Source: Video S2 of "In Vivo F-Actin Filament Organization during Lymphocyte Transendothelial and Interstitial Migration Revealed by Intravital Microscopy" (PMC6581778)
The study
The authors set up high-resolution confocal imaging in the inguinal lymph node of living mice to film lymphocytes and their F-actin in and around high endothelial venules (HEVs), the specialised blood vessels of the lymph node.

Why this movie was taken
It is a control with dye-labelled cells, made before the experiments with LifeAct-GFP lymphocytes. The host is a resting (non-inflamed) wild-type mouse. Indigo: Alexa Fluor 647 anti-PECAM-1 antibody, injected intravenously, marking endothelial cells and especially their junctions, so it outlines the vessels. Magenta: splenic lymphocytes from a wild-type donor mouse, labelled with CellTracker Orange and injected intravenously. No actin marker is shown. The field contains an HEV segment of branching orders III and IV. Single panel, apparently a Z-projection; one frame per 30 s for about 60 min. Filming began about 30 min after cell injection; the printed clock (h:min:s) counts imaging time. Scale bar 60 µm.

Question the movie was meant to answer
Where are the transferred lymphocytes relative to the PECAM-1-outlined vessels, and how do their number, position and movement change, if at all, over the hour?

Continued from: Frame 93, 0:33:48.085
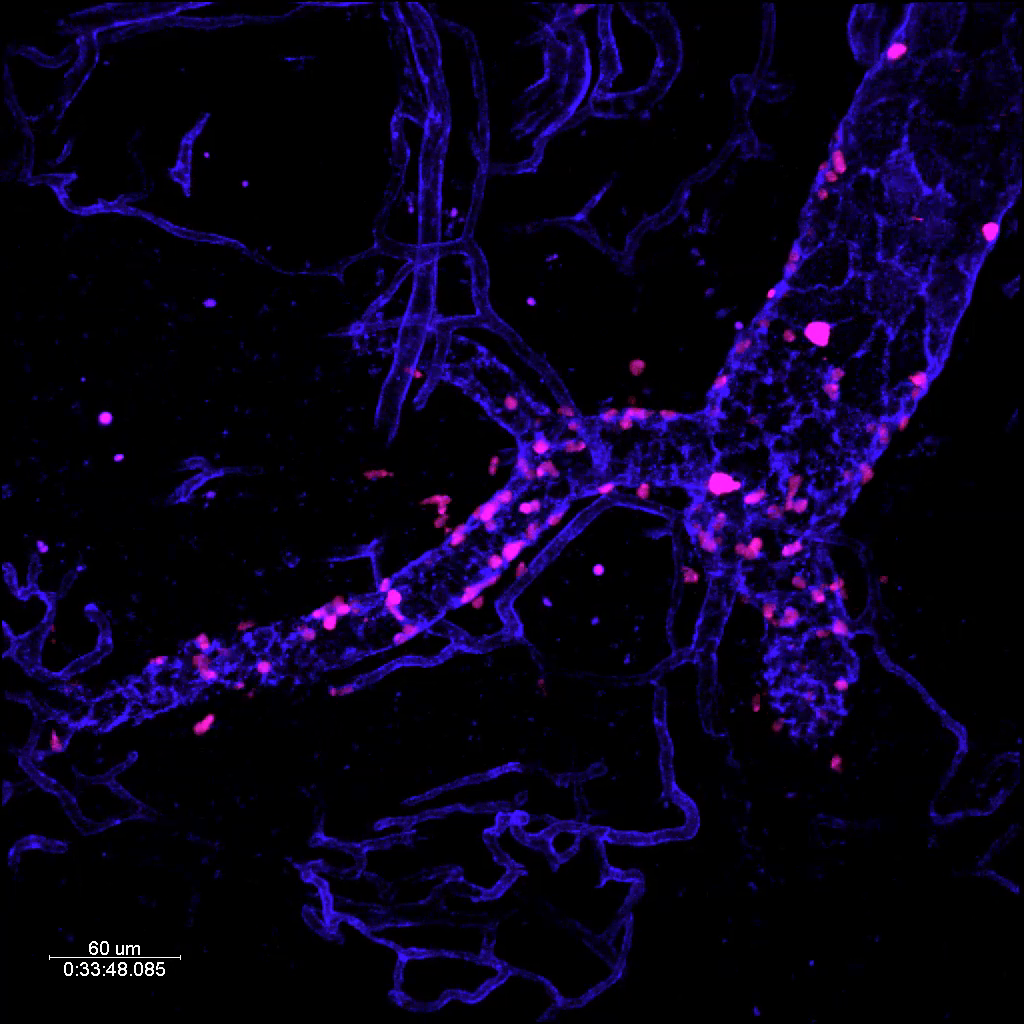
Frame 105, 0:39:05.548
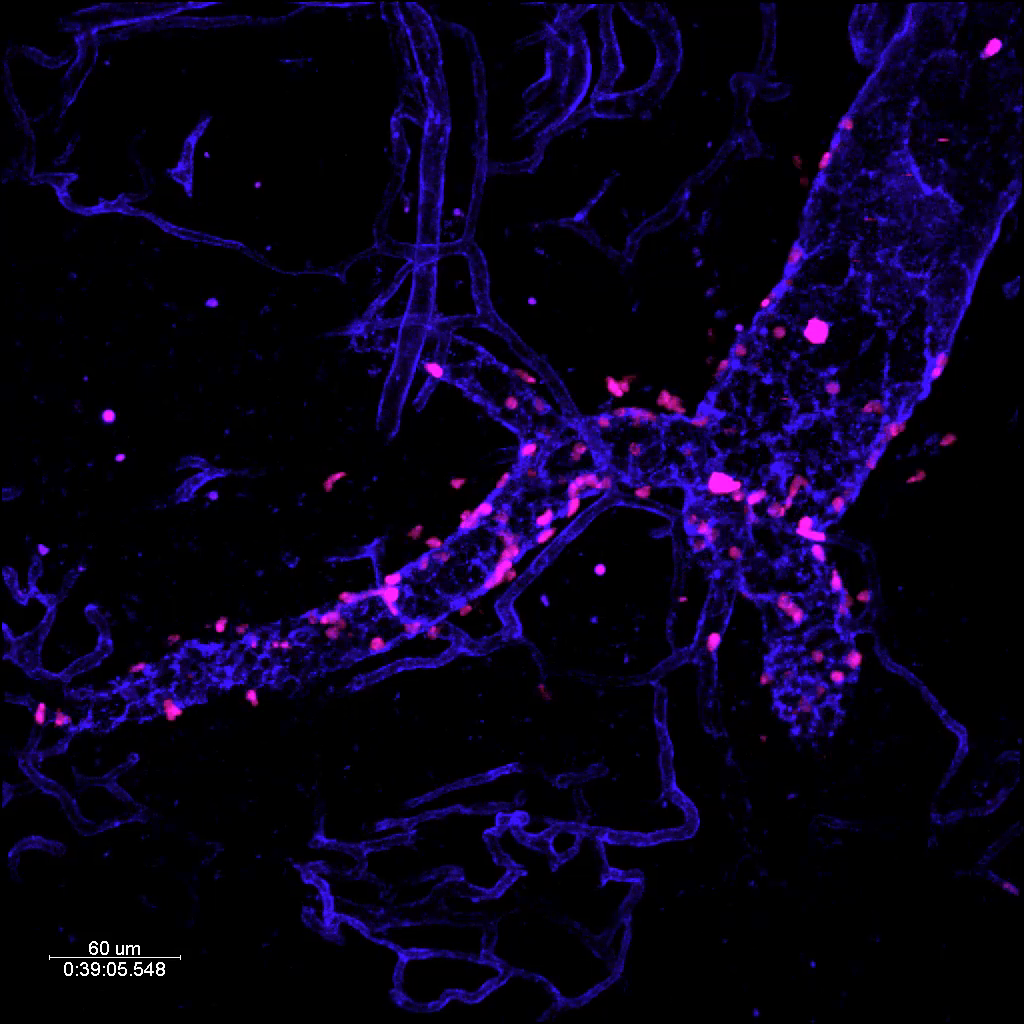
Exit from the HEV is spreading to more of the network while capture continues. A bright cell straddles the connecting branch's PECAM-1-lined outer wall from 35:47 to 37:46, stretched perpendicular to it, and lies free beyond it at 38:25. This is the clearest exit so far, although projection hides its luminal start; the two to three minutes fit the 1.5 to 3 min reported for crossing HEV endothelium [PMC9715433]. It emerges where an earlier cell left, and a second group forms farther along the same wall from 37:46, so cells probably leave through shared sites. Exit hot spots of this kind are known from other HEV work [PMC9715433]. Two more cells now lie about 20 µm beyond the wide venule's wall. The farther migrant shifts another 20 µm or so, mostly before 36:26, again stop-and-go. The cell near the long branch's far end seems to return toward the wall, so exit is not always followed by departure.

Inside, a bright rod moves about 24 µm across the junction from 36:26 to 39:05, fitting polarised crawling at about 9 µm/min. A rolling file at 37:46 clears from the lower branch. Of the two bright cells holding on the upper venule, one creeps downstream out of the field by 38:25. The other leaves its site by 36:26, when a bright cell begins to hold about 75 µm farther downstream, perhaps the same cell re-arresting. Unusually, a round cell has stayed in a narrow vessel since 35:07. The two long-arrested cells remain anchored.

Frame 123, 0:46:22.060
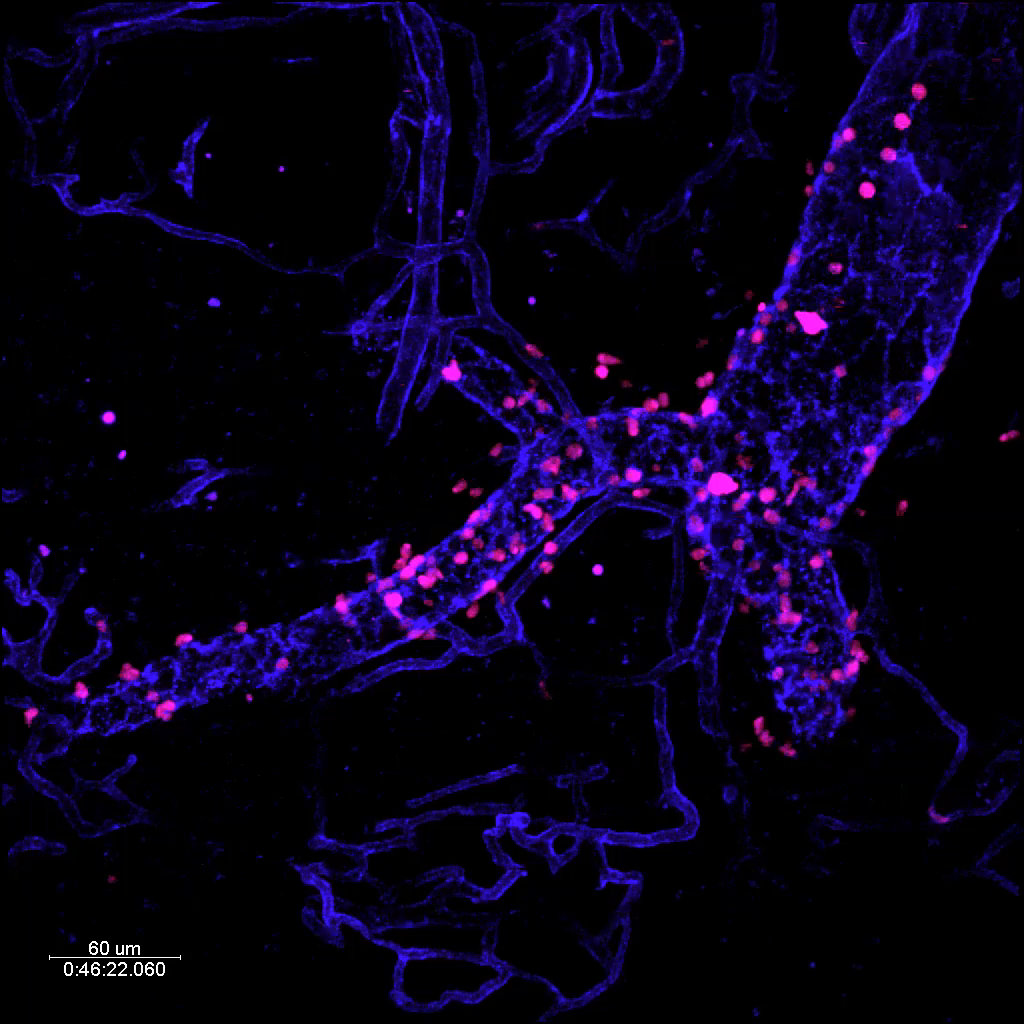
The HEV is now feeding lymphocytes into the parenchyma at more sites while recruitment picks up again, so the number of cells over the vessels starts to rise after a flat period. A new group appears just beyond the lower branch's tip from 43:43, where almost none lay before, suggesting a second shared exit site; arrival from below the imaged depth is also possible. Beyond the connecting branch, one of the two groups loosens and shifts about 12 µm outward.

The rod that crawled across the junction takes another way out. From 39:45 it reaches the mouth of a thin capillary at the venule's corner and follows that vessel's curve for about 20 µm until 41:04, then is lost. It probably crawled into the capillary, perhaps against flow, or along its outer surface.

Cells already outside move independently. One beyond the wide venule travels about 28 µm away, while its neighbour stays nearer the wall. The far migrant turns and covers roughly 37 µm by 43:43, about 8 µm/min, then nearly stops and fades after 45:42, probably in depth. Such movement probably follows stromal fibres and CCL21, which are unlabelled here.

Inside, round cells cross the wide venule at 41:04, clear by 41:44, and return as a new file at 46:22. A bright cell or pair holds at its corner with the connecting branch from 41:04. The cell in the narrow vessel is gone by 43:03 after more than seven minutes, so it lodged only temporarily. The long-anchored cell protrudes again without leaving; the junction cell stays put.

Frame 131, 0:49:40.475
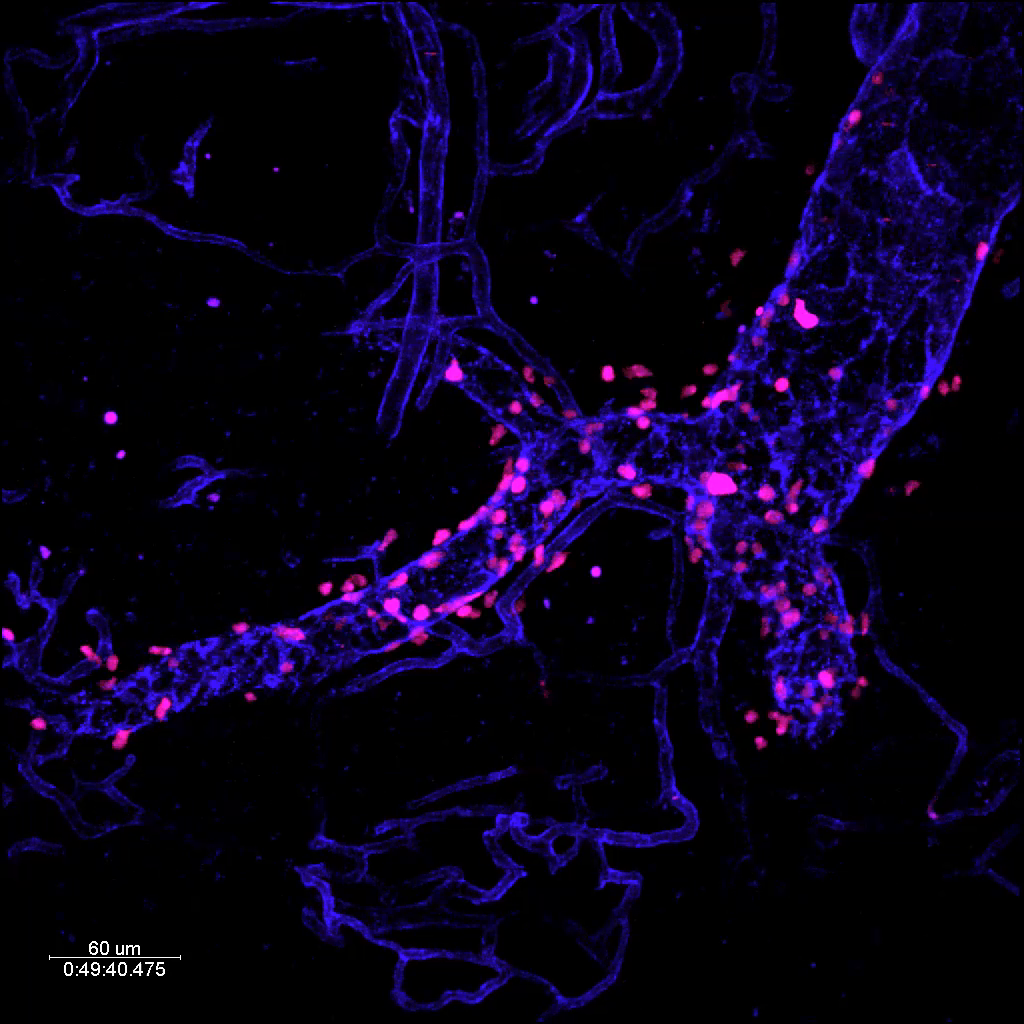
Exit from the HEV now extends along the long side branch and to both walls of the wide venule, while recruitment continues and raises the number of cells over the vessels further. Cells scattered across the middle of the side branch at 46:22 lie mostly along or just outside its two PECAM-1-lined edges by 49:40. Many have probably crossed or are pausing around the vessel, although projection still cannot separate these from cells inside the wall.

One dim cell leaves the wide venule's wall and moves about 18 µm into the parenchyma. On the opposite wall, two cells now lie just outside, where one sat at the edge before. Departure remains uneven: a cell beyond the connecting branch slides about 15 µm parallel to it by 47:41, then pauses, and the group beyond the lower branch's tip lingers nearby.

Inside, rolling files appear at 48:21 and 49:00 and clear by 49:40. The long-anchored cell extends a narrow process toward the venule wall, then retracts it, while its body slides about 5 µm the same way. Its adhesion therefore allows slow crawling; the junction cell stays fixed.

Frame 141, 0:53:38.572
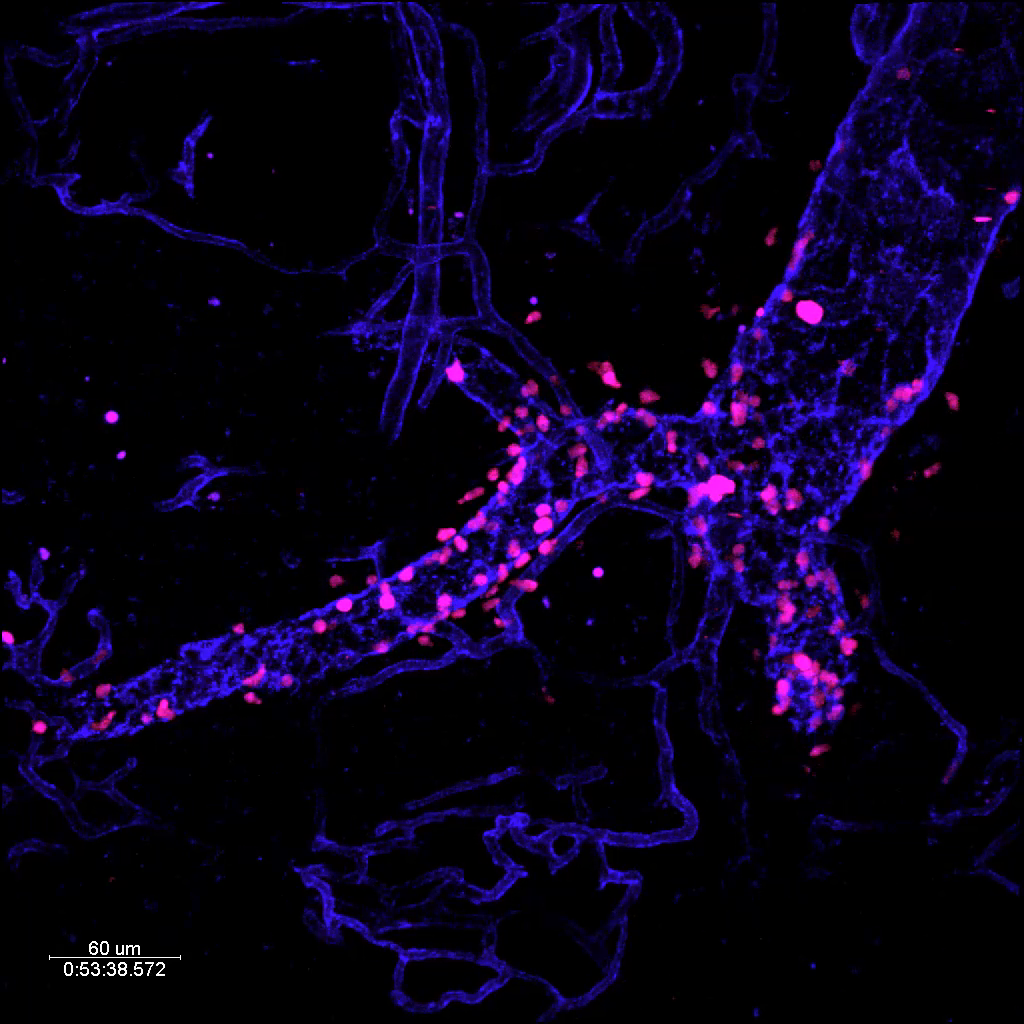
The HEV is still recruiting and releasing lymphocytes at once, with many cells now waiting at the lower branch. From 52:19 a bright cluster persists within its PECAM-1-lined tip and grows by 53:38, while the group just outside thins to one or two cells. Capture or slowed crawling probably fills the tip as earlier migrants disperse, although re-entry or movement in depth is possible.

Outside cells still lack a common direction. One beyond the wide venule turns back, moving about 18 µm to within roughly 15 µm of the wall. A dim cell newly outside the short branch drifts about 13 µm between 51:39 and 53:38. Two beyond the connecting branch meet and stay in contact.

Rolling files cross the long side branch at 50:59 and the junction and wide venule at 51:39, each clearing by the next view. Several cells gather on the venule's opposite wall, probably newly arrested. The long-anchored cell rounds up without detaching; the junction cell looks lobed, perhaps touching a neighbour.

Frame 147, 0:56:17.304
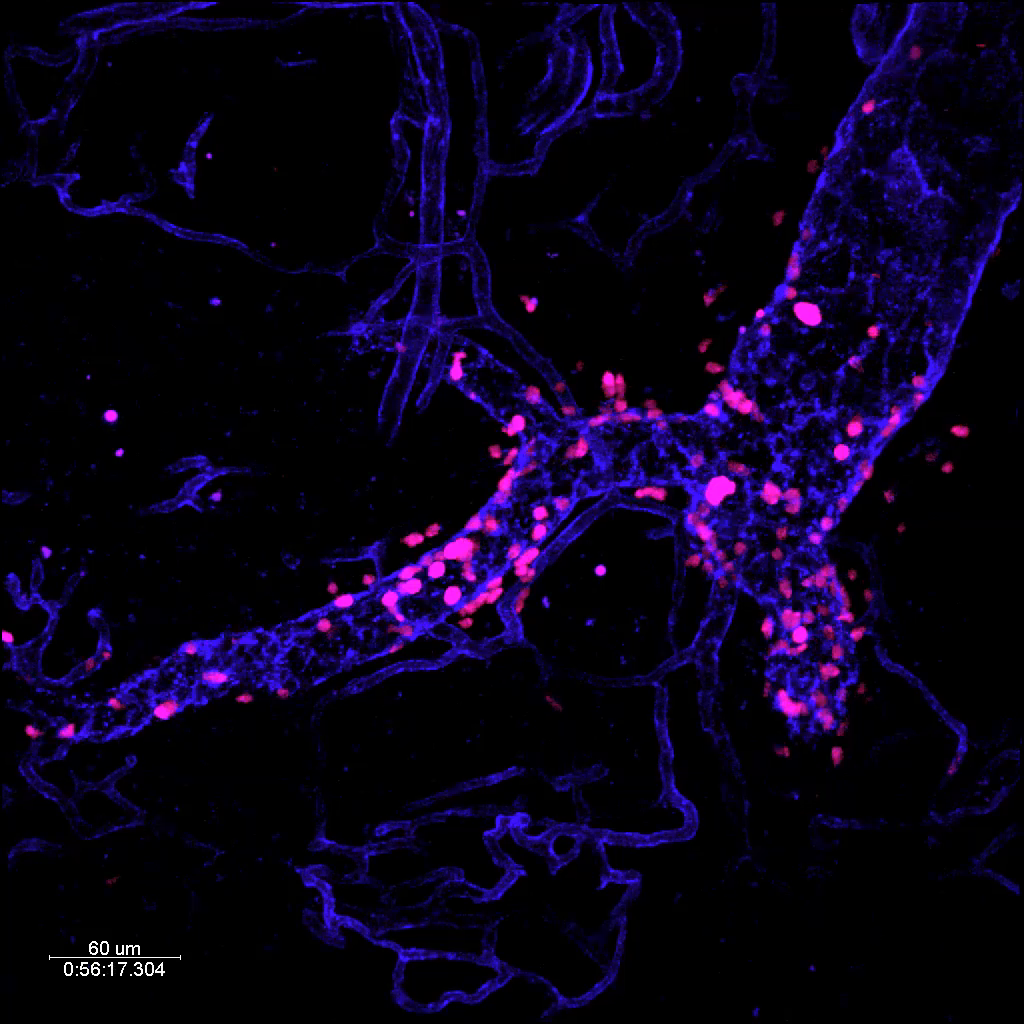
The HEV still holds a large pool of lymphocytes, and capture and exit continue together with no sign of slowing. The cluster I described as filling the lower branch's tip breaks up by 54:18, so it was partly transient; one bright round cell stays there for the next two minutes among many dim cells, probably newly arrested. Rolling files cross the wide venule at 54:18 and 55:37 and clear by the next view. At 56:17 bright round cells crowd the middle of the long side branch, only one of them clearly present since 54:57.

Outside the connecting branch, another cell joins the contacting pair, bridging toward the PECAM-1-lined wall, which supports a shared exit site. A cell beyond the venule's opposite wall moves about 14 µm.

The junction cell loses its lobes while staying fixed, so a neighbour probably left. At the short upper branch's end, an anchored cell stretches into a 13 µm dumbbell, probably a protrusion.

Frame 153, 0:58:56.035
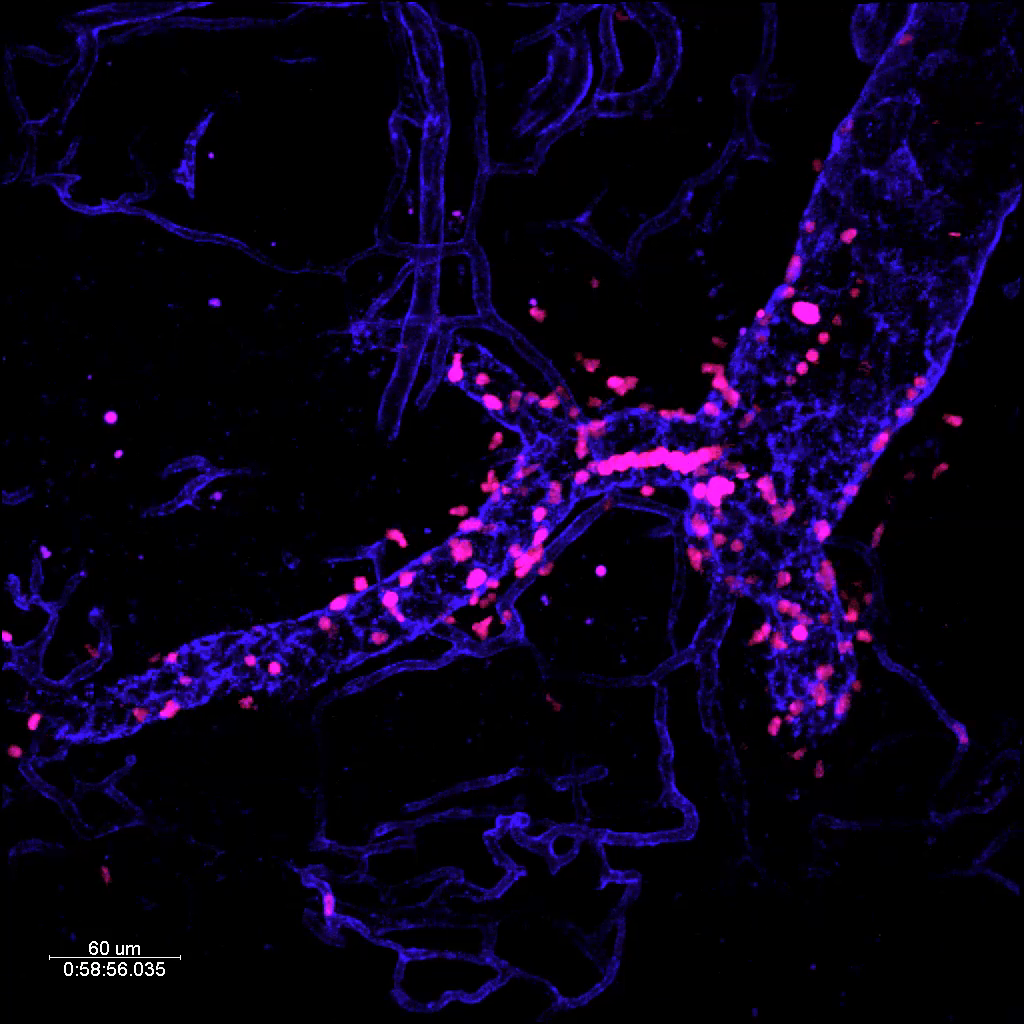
The HEV ends the hour still capturing lymphocytes, and different phases of recruitment coexist on its wall. At 58:56 a file of overlapping round cells spans about 50 µm of the connecting branch, where none was visible 40 s earlier. Its spacing is tighter than in earlier files, suggesting a cell rolling more slowly and caught repeatedly, although a train of cells remains possible. Most of the bright cells crowding the long side branch at 56:17 were gone by 56:56, so that crowd was largely passing traffic.

Other cells crawl. One moves steadily about 14 µm into the short upper branch, probably against flow, and another shifts similarly along the long branch. A cell sits in a distal capillary from 56:56 to 58:16, then slips about 13 µm along, fitting physical delay rather than HEV-type capture.

Outside, the cell bridging to the connecting branch's wall has pulled clear, supporting exit there. The two large long-anchored cells remain, as does a smaller bright cell at the capillary inlet of the long side branch, present at that spot since the first minutes. Over the hour, labelled cells have multiplied and spread from the vessels into nearby parenchyma, while exchange at the wall continues.

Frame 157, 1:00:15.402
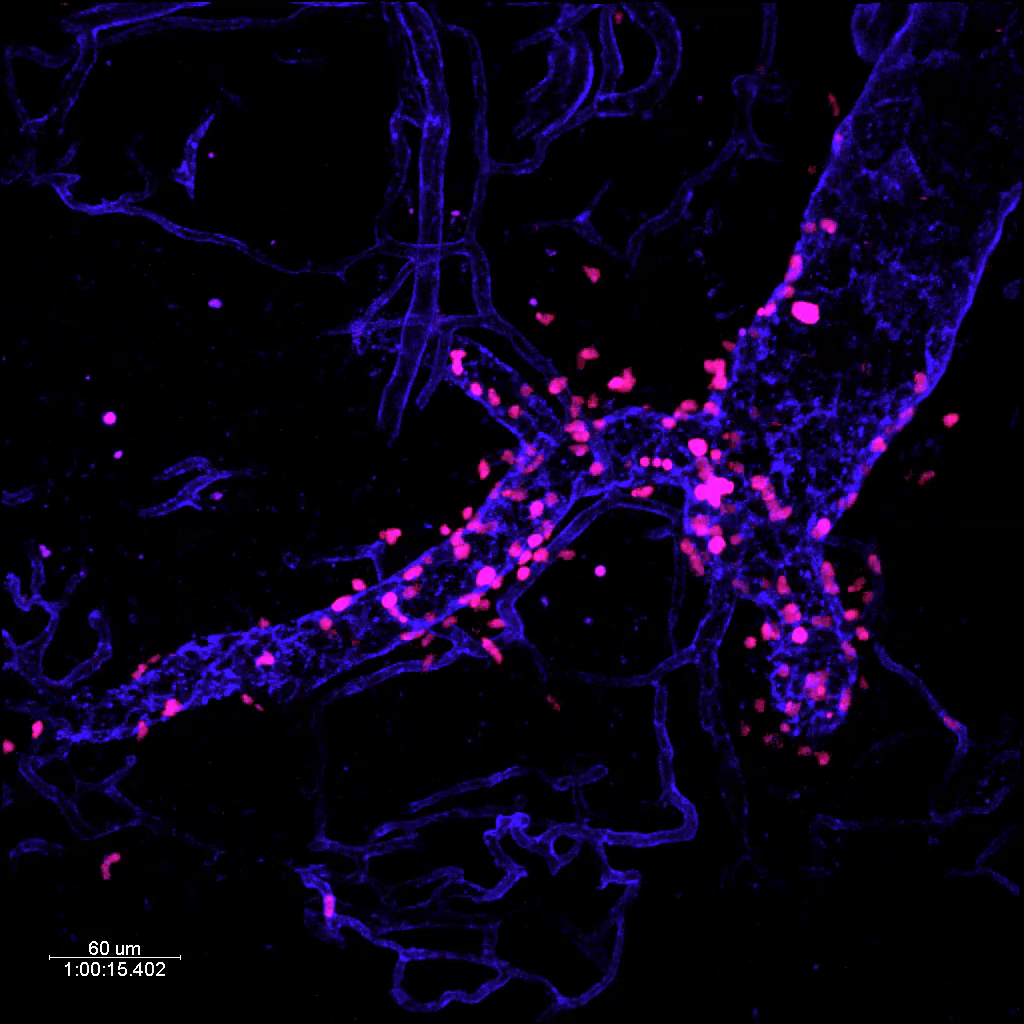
The HEV clears its rolling traffic and may keep one cell. By 59:35 the 50 µm file in the connecting branch is gone, and one bright round cell sits near its downstream end. At 1:00:15 a similar cell lies about 10 µm farther toward the wide venule. This favours one slow roller caught repeatedly, now braking or crawling, although it could be a new arrival. Another file on the upper venule wall appears and clears within one interval, and three closely spaced spots then cross the connecting branch.

Exit appears to resume around the lower branch's tip, where more dim cells lie just outside the PECAM-1 outline. Another outside cell moves roughly 14 µm alongside that branch, while one beyond the wide venule drifts a few micrometres back toward its wall.

The junction cell becomes four-lobed without moving, probably through contact with neighbours. The other long-anchored cell also stays, and a capillary cell remains lodged. Capture, adhesion and parenchymal migration therefore still overlap as filming ends.

